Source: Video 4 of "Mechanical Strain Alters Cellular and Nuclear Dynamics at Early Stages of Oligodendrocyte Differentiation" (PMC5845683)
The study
The authors culture oligodendrocyte progenitor cells (OPCs) from neonatal rat cortex on fibronectin-coated silicone (PDMS) plates, hold some plates at a constant 10% tensile strain, and film the living cells to ask how stretch affects cell and nuclear behaviour.

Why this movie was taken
Most of the study uses differentiation medium; this movie shows cells in proliferation medium, which contains the growth factors PDGF-A and FGF2 and keeps OPCs in a progenitor state. Left panel: proliferation medium, no strain. Right panel: proliferation medium plus 10% static strain. The images are bright-field and grey, with no fluorescent marker. The cells have rounded bodies and thin extensions called processes. The printed clock runs from 0.0 to 59.4 min over 100 frames, about 36 s apart; the legend instead says 30 s and 30 min, so the clock is used here. Time since strain began and the stretch direction are not stated. Scale bar 50 µm.

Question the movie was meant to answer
In proliferation medium, what do the cell bodies and their processes do over time, and does this differ between unstrained and strained cells?

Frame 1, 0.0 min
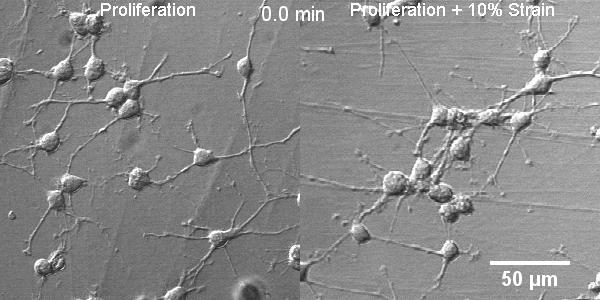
Oligodendrocyte progenitors are the migratory, dividing cells that later make myelin, and here PDGF-A and FGF2 should be holding them in that exploratory state. In OPCs generally, microtubules support the process shafts while actin drives motile tips that probe the surroundings. Integrins grip the fibronectin, so stretching the silicone can load the cytoskeleton and, through it, the nucleus. The experiment asks whether sustained strain alters how the processes extend and retract and how the cell bodies move.

Both populations start with progenitor-like shapes: compact bodies roughly 10–15 µm across bear a few thin processes, some reaching 50 µm or more. Without strain, many cells are bipolar or sparsely branched, and several processes end in small forks or splayed tips, probably the exploratory ends. Under strain, most central cells form a chain and cluster linked by thick, taut-looking processes, while neighbours still send out fine, branched ones. Some coarse, granular bodies in that cluster may be unhealthy cells, though bright-field cannot confirm this. The long parallel lines there are probably silicone texture, so they should not be read as aligned processes. The clustering could reflect plating or earlier migration as easily as strain, and one frame cannot show which tips or bodies are moving.

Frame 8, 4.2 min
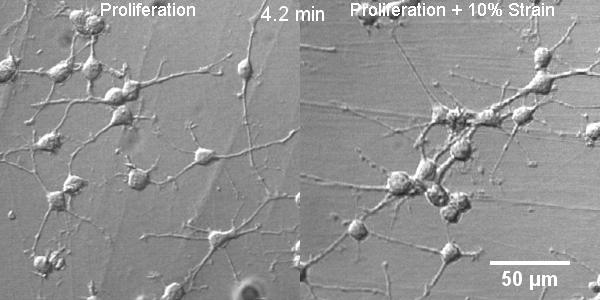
Within minutes, progenitors in both conditions shift their bodies and remodel their processes, so strain has not frozen them. The clearest unstrained event is one member of the tight trio pulling free: its body moves about 6 µm along its long leading process, mostly between 1 and 3 min, while that process stays in place. This looks like somal translocation, in which actomyosin and microtubule motors probably bring the nucleus and body along an anchored process. A nearby cell rearranges short protrusions around its body, and fine branches elsewhere change shape.

Under strain, the chain mostly stays linked, but its middle cell rounds up and the thick strand joining it to the lower cluster becomes clearer. A curved strand beside it thins, and a downward process loses much of its splayed, forked tip. Bodies in the lower cluster shift by a few micrometres and look smoother, weakening my suggestion that they are unhealthy, although a focus change could contribute. Tension between attached cells may limit their net movement, but contact and strain cannot be separated here.

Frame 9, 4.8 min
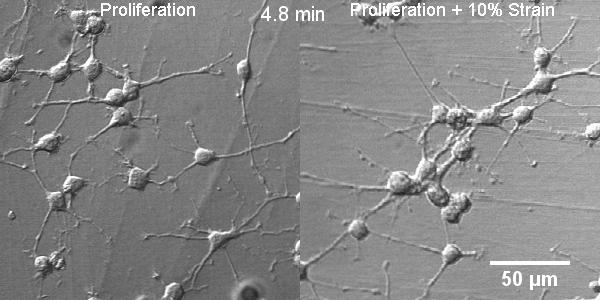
Over these 36 s, progenitors in both conditions mostly hold their bodies in place while their finest protrusions keep changing. This fits a common pattern in migrating glia, in which actin-rich tips remodel faster than the nucleus and body can be moved.

Under strain, one small, flat process ending beside the chain condenses into a compact knob without changing position. It has probably lost spread actin and adhesion area, an early step that may or may not lead to retraction, though a slight focus shift could exaggerate the change. The lowest cell in this group loses the hooked end of its short side process, leaving a blunter shaft, while the shaft itself stays put. The chain's granular middle cell remains rounded, and its links hold.

Without strain, the body that moved earlier shows no clear further advance, suggesting that its translocation is intermittent. One interval cannot show whether strain changes tip turnover.

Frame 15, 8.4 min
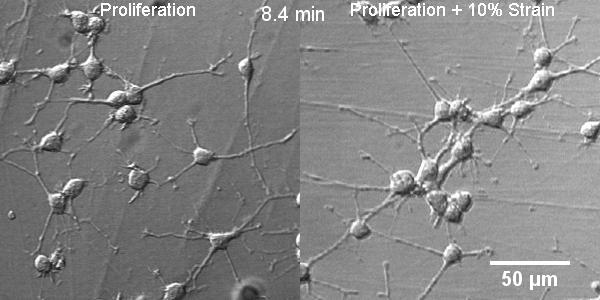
Progenitors under strain are now breaking attachments, so my earlier idea that the cluster's links simply restrain movement needs narrowing. The lower cluster's oval cell keeps a pointed end on its neighbours until about 7.8 min, then within 36 s that end lets go, pulls back 2–3 µm and flattens. The body itself shifts only about 1 µm in that step, and a stubby protrusion appears beneath it. A contact or adhesion probably gave way under actomyosin tension, though so small a recoil suggests modest tension and strain need not be the cause. Nearby, one chain cell's downward process shortens gradually, leaving thin threads running to small knobs, probably retraction fibres still held on fibronectin. Another chain cell's free side now bears a clear fan of fine spikes, either filopodia or retraction fibres.

Without strain, the trio member that left now slips back 3–4 µm and rounds up while its outward process thins and breaks into remnants, so its earlier advance was not sustained translocation. One of its partners starts to withdraw its own long process, whose tip loses nearly 20 µm and leaves a thin thread. A neighbour loses its bridge to the next cell and keeps short spikes. Both conditions therefore show retraction and detachment.

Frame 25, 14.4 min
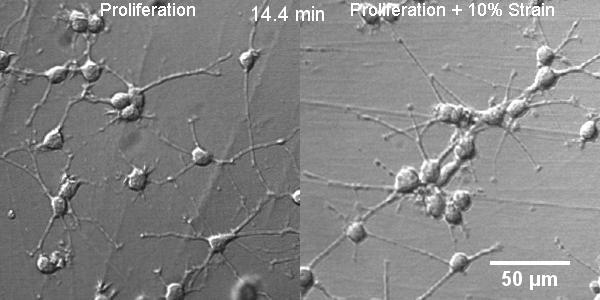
Under strain, the breakage I described is being undone. The oval cell, now against its neighbouring pair, swings its stubby protrusion sideways by 9.6 min and collapses it into ruffles by 10.2 min. The cell then stretches back toward the chain's base through ruffled material and opens a gap from the pair. It is probably forming new contacts by actin-driven protrusion, so the break was not a lasting departure.

Strained processes can grow and shrink at once. The chain's middle cell lengthens a straight process by about 5 µm, and the downward process that had been shortening beside it regrows roughly 10 µm by 11.4 min, ending on a knob it had left behind. A retraction fibre may have guided it. Meanwhile a neighbour's knobbed process shortens 7–8 µm, mostly between 11.4 and 12.6 min. The lowest cell shifts about 6 µm, its side process still extended ahead of it.

Without strain, a bipolar cell's body slides 4–5 µm along its processes, a better case of somal translocation. The trio packs tighter, and the partner's withdrawing process finishes shortening by about 12.6 min. Both conditions remain motile.

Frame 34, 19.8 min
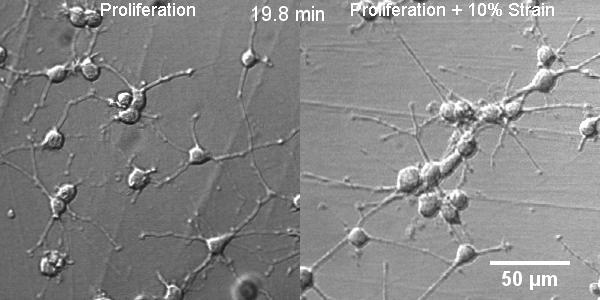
Under strain, the oval cell redirects its protrusive activity rather than securing the chain contact I suggested. Ruffles gather on its outer side, then drive out a process by 16.8 min that reaches roughly 15 µm from the body by 19.2 min, with a splayed, growth-cone-like tip that becomes faint by 19.8 min, through flattening or defocus. Meanwhile the body smooths and rounds, separating further from the adjacent pair. Actin polymerisation with new fibronectin adhesions probably powers this. The lowest cell's body gradually moves another 6 µm or so and its side process advances about as far without lengthening, consistent with adhesion at the front and contractility bringing the body along.

Without strain, the most abrupt change is in the trio. The member that had been withdrawing its long process rounds and turns knobbly within about a minute near 16.5 min, and then shrinks to a compact, refractile body. Violent blebbing or early death is likely, but bright-field cannot say which. Its upper partner loses the fork of its own long process, which retracts about 25 µm, fastest from roughly 16 to 19 min, so that anchorage was temporary. Retraction dominates there, but strained cells can clearly still build processes.

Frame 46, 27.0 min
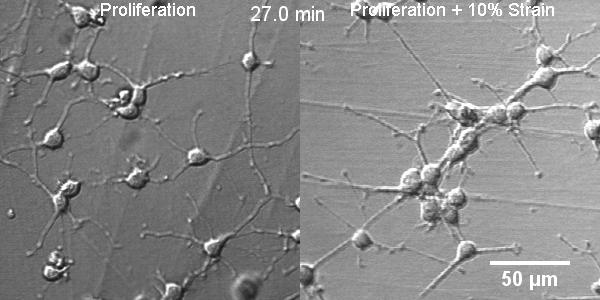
Strained progenitors again withdraw what they have just built. The oval cell's new process loses its splayed tip, which condenses to a knob by 21.0 min; the process then thins and is reduced to short stubs by about 23.4 min. Its adhesions probably never matured enough to resist contractility. Nearby, a forked process gradually loses most of its upright branch, and one of the chain cell's two downward processes retracts. The chain's elongated cell draws about 5 µm toward its upper neighbour, narrowing its broad link with the lower cluster to a thin strand, so this chain is still pulling itself apart and regrouping.

Without strain, a second cell collapses: one member of the uppermost pair is smooth and round at 22.8 min, irregular and lobed by 23.4 min, and broken into small refractile lumps by about 25–27 min, while its partner stays smooth. The trio's knobbly member remains condensed. Blebbing passing into apoptosis is the likeliest reading, though shrinkage and blebbing can be reversible in stressed neuronal cell lines (PMC10329692). In the lower pair, the member that has been knobbly since the start stays so, and its rounded neighbour ruffles briefly near 20–21 min and then smooths. The isolated short-spiked cell raises a fan of new protrusions, and the trio's long process becomes thin and beaded, with a fine thread toward the next cell.

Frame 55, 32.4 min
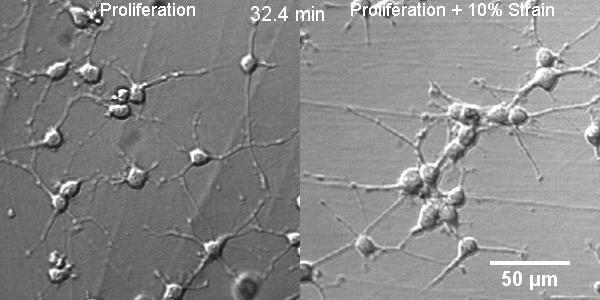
Strained progenitors are again giving up one long process while building another. The long process running from the chain's upper-left cell toward the cell above it detaches by about 28.8 min, pauses, then shortens quickly after about 30.6 min, losing roughly 45 µm overall and leaving a short, knobbed branch. Loss of distal adhesion followed by actomyosin-driven withdrawal would explain this.

The oval cell pushes out a blunt lobe by 28.8 min, loses it, passes through a ruffled, spiky phase, then extends a tapered process toward a branch point on its lower-left neighbour's process by 32.4 min. A faint thread already lay along this path, so the cell may be following an earlier contact or retraction fibre. Repeated attempts suggest that protrusion is plentiful but adhesion is short-lived.

Without strain, a gap opens around the trio's lower cell as it rounds apart from its partners. The trio's condensed member and the collapsed cell of the uppermost pair show no recovery: both stay small and refractile, while the smooth cell beside each keeps its shape and bears protrusions. That persistence favours early death over passing blebs. The lower pair remains two bodies, one knobbly and one smooth, with no division.

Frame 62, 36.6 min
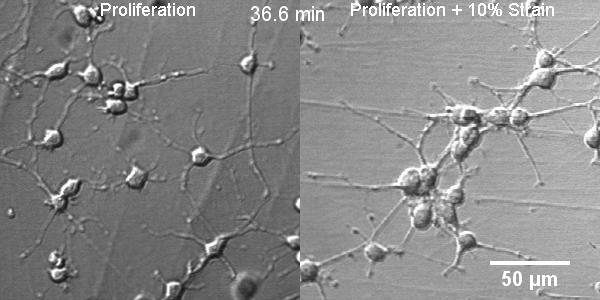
Strained progenitors are now remodelling their contacts as well as losing them. The oval cell's process reaches its lower-left neighbour's process but thins while the oval body rounds up, so this contact looks weak. That neighbour's body meanwhile slides steadily about 7-8 µm toward the contact and its distal process fades, leaving it with new knobbed spikes. Contractility is probably drawing the body forward, though a pull through the contact is also possible. The lowest cell withdraws roughly 15 µm of its long tapered process, mostly by 34.8 min, and the end becomes forked, suggesting that the remaining adhesions hold.

The chain's elongated cell bunches against its upper neighbour, then sends down fine spikes. By 36.6 min one appears to meet an upward process from the lower cluster, possibly a replacement for the weakening link. The previously shortened upright branch also appears to join the upper-left cell's stub.

Without strain, a neighbour's curved process loses its clear link with the trio, whose lower cell stays separated. The two collapsed cells remain condensed, and the lower pair is unchanged.

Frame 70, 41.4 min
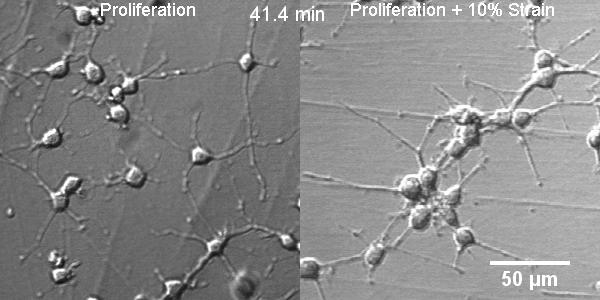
Strained progenitors can still extend processes, and this interval gives the clearest advance: the upward process from the lower cluster's right-hand cell lengthens by about 10 µm toward the chain, ending in a finely branched tip. Actin-driven protrusion with microtubules filling in behind would explain such growth, though its contact with the chain remains uncertain. Meanwhile the lowest cell's forked process continues to thin and shorten, so I was too confident that its remaining adhesions would hold. The lower-left neighbour becomes spiky around 38–39 min, loses its stout side protrusion, then smooths and elongates toward the cluster.

Without strain, the trio's lower cell moves about 5 µm away, while the leading cell raises a spray of fine processes. Its beaded leading process now reaches the next cell, favouring regrowth, perhaps along the earlier thread. That target's long descending process loses its lower connection by 41.4 min, leaving a free end. Contacts are therefore both made and broken in each condition.

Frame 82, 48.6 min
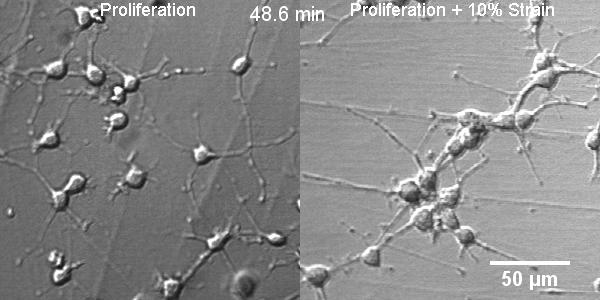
Progenitors now use some of their links to reposition their bodies, while poorly held processes still retract. Under strain, the oval cell's link to its lower-left neighbour thickens and the oval body becomes teardrop-shaped along it, so I was wrong to call this contact weak. The neighbour turns smooth and triangular, and the cell beyond it moves 4–5 µm closer, consistent with actomyosin tension passing through a better-anchored link. The chain's upper-left cell also glides about 5 µm along the chain. By contrast, the rejoined branch to the chain thins to a beaded thread, and the lowest cell's forked process is reduced to short spikes.

Without strain, a cell that came in at the edge of the field slides steadily 7–8 µm toward its branched neighbour along their shared process, a clear case of somal translocation. That neighbour withdraws about 19 µm of its opposite process, fastest between 45 and 47.4 min. The trio's beaded process breaks up into separate beads and a thin thread, yet the thread still reaches its target at 48.6 min, so this contact weakens without clearly parting. The trio's lower cell moves another 4–5 µm away. Selective stabilisation and retraction therefore occur in both conditions.

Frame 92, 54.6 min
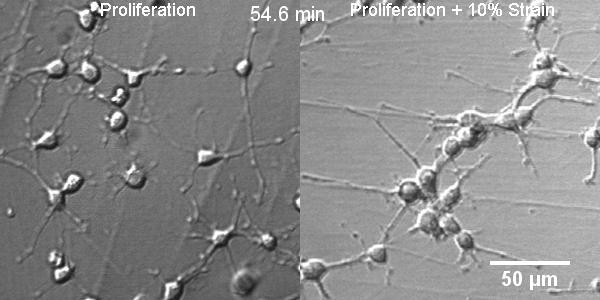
Under strain, traction in the cluster shifts from one link to another. The oval cell keeps its thick link to the lower-left neighbour until about 52.8 min, thins it by 53.4 min and loses it by 54.6 min, rounding up about 4 µm away with a short stub left behind. Its contact or adhesion probably yielded under actomyosin tension, so I gave that link's earlier thickening too much weight as a sign of lasting anchorage. The neighbour does not recoil. It has crept about 4 µm toward the cluster, where its second process still reaches the upper pair. The chain's elongated cell also rounds up, while ruffling beside the upper-left cell gives way to two straight processes.

Without strain, a bipolar cell moves about 5 µm toward its branched neighbour, and the trio's leading body shifts 3–4 µm outward and becomes triangular, consistent with somal pulling. The trio's condensed member stays refractile and knobbly, still with no sign of recovery, and the lower pair has not divided. Translocation and contact turnover persist in both conditions.

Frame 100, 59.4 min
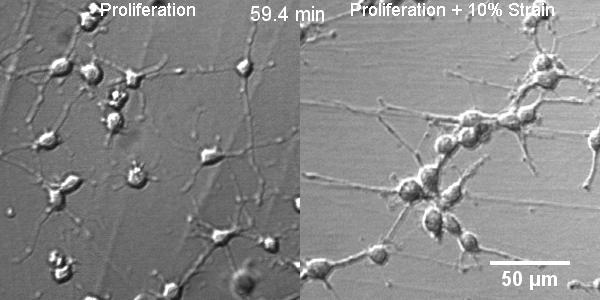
Strained progenitors keep trading positions inside an intact network. The chain's rounded cell creeps about 4 µm from its upper neighbours toward the lower cluster, mostly by 57.0 min, probably as actomyosin shortens its cluster-side link. The oval cell, freed from the lower-left link, loses its stub and shifts about 3 µm against the adjacent pair, becoming smooth and elongated; traction from its remaining contacts could explain this. The cell beyond the lower-left neighbour slides another 3–4 µm toward it. The upward process loses its fine branches while its shaft holds, so tips remain more changeable than shafts.

Without strain, two cells shift about 3 µm along existing processes, and one rounded cell elongates against its partner. The two cells that collapsed earlier remain condensed, and the lower pair has not divided.

Over the hour, processes extend and retract and bodies move intermittently in both conditions. The largest shift among strained bodies followed for the whole hour is the chain's upper-left cell, about 19 µm along the chain; the unstrained cell that entered at the edge covers roughly 20 µm. Strain therefore does not abolish motility, but different cell density in a single pair of fields prevents judging subtler differences.

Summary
Progenitors in proliferation medium move by cycles of protrusion, adhesion and contraction. Tips change within 36 s, shafts usually last longer, and bodies shift a few micrometres at a time. Actin protrusion, fibronectin adhesion and actomyosin tension probably drive this, but none was labelled.

Without strain, a trio member advanced along its process by 4.2 min but slipped back by 8.4 min. Another trio member collapsed into a small refractile body near 16.5 min and never recovered; one of the uppermost pair did the same from 23.4 min. The trio's long process retracted about 25 µm by 19.8 min, regrew thin and beaded, reached the next cell by 41.4 min and stayed joined to it by a thin, sometimes barely visible thread. The trio separated, while a cell that entered at the edge travelled roughly 20 µm.

Under strain, the oval cell let go of its neighbours near 8 min, extended a process of about 15 µm by 19.2 min and lost it by about 23 min. Its later link to a neighbour thickened by 48.6 min and broke by 54.6 min. A process of about 45 µm withdrew around 29–32 min, another extended by 41.4 min, and chain cells regrouped through 59.4 min, one gliding about 19 µm along the chain.

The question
In both conditions, processes extend, branch, retract and make or lose contacts, while bodies move intermittently, often along processes. The 8.4, 27.0 and 41.4 min frames show this turnover, and comparing 0.0 with 59.4 min shows that bodies were displaced. Sustained 10% strain therefore does not visibly abolish motility or process remodelling.

The movie answers the first half clearly and the comparison only partly. Among bodies followed for the whole hour, about a dozen in each panel, the median net shift was roughly 4 µm without strain and 10 µm with it. Both ranges were wide: some cells in each panel hardly moved, and the unstrained edge cell, absent at the start and so not counted, travelled as far as any strained one. The strained cells sit in a crowded cluster pulling on one another, two unstrained cells collapsed, and there is one field of each, so neither a strain effect nor equivalence is established. Other work found that sustained strain lowers OPC proliferation (PMC5397481), but no division was seen in either panel here.

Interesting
First, new processes may follow old routes. One strained process regrew onto its own knob by 11.4 min, the oval cell extended along a faint thread by 32.4 min, and the unstrained trio's process regrew where one had withdrawn. Retraction fibres or deposited matrix could guide them. My confidence is moderate; membrane and fibronectin labelling, with track erasure, would test it.

Second, contacts may carry force between cells. Body movement along links from 36.6 to 54.6 min suggests tension, although the oval cell's release near 8 min moved its body only about 1 µm. I am moderately sure of tension but unsure whether it crosses contacts or acts on substrate adhesions; laser severing, traction microscopy and myosin inhibition would distinguish these.

Third, the two collapses occurred only in the unstrained field: smooth cells became lobed within about a minute, shrank and stayed refractile for over half an hour. A knobbly body in the lower pair was already like that at the start. Apoptosis is likely but unproven, and culture or imaging stress could cause it; such blebbing can be reversible in neuronal cell lines (PMC10329692). Two cells cannot show protection by strain. Viability and caspase reporters, with reduced illumination and replicate fields, would help.

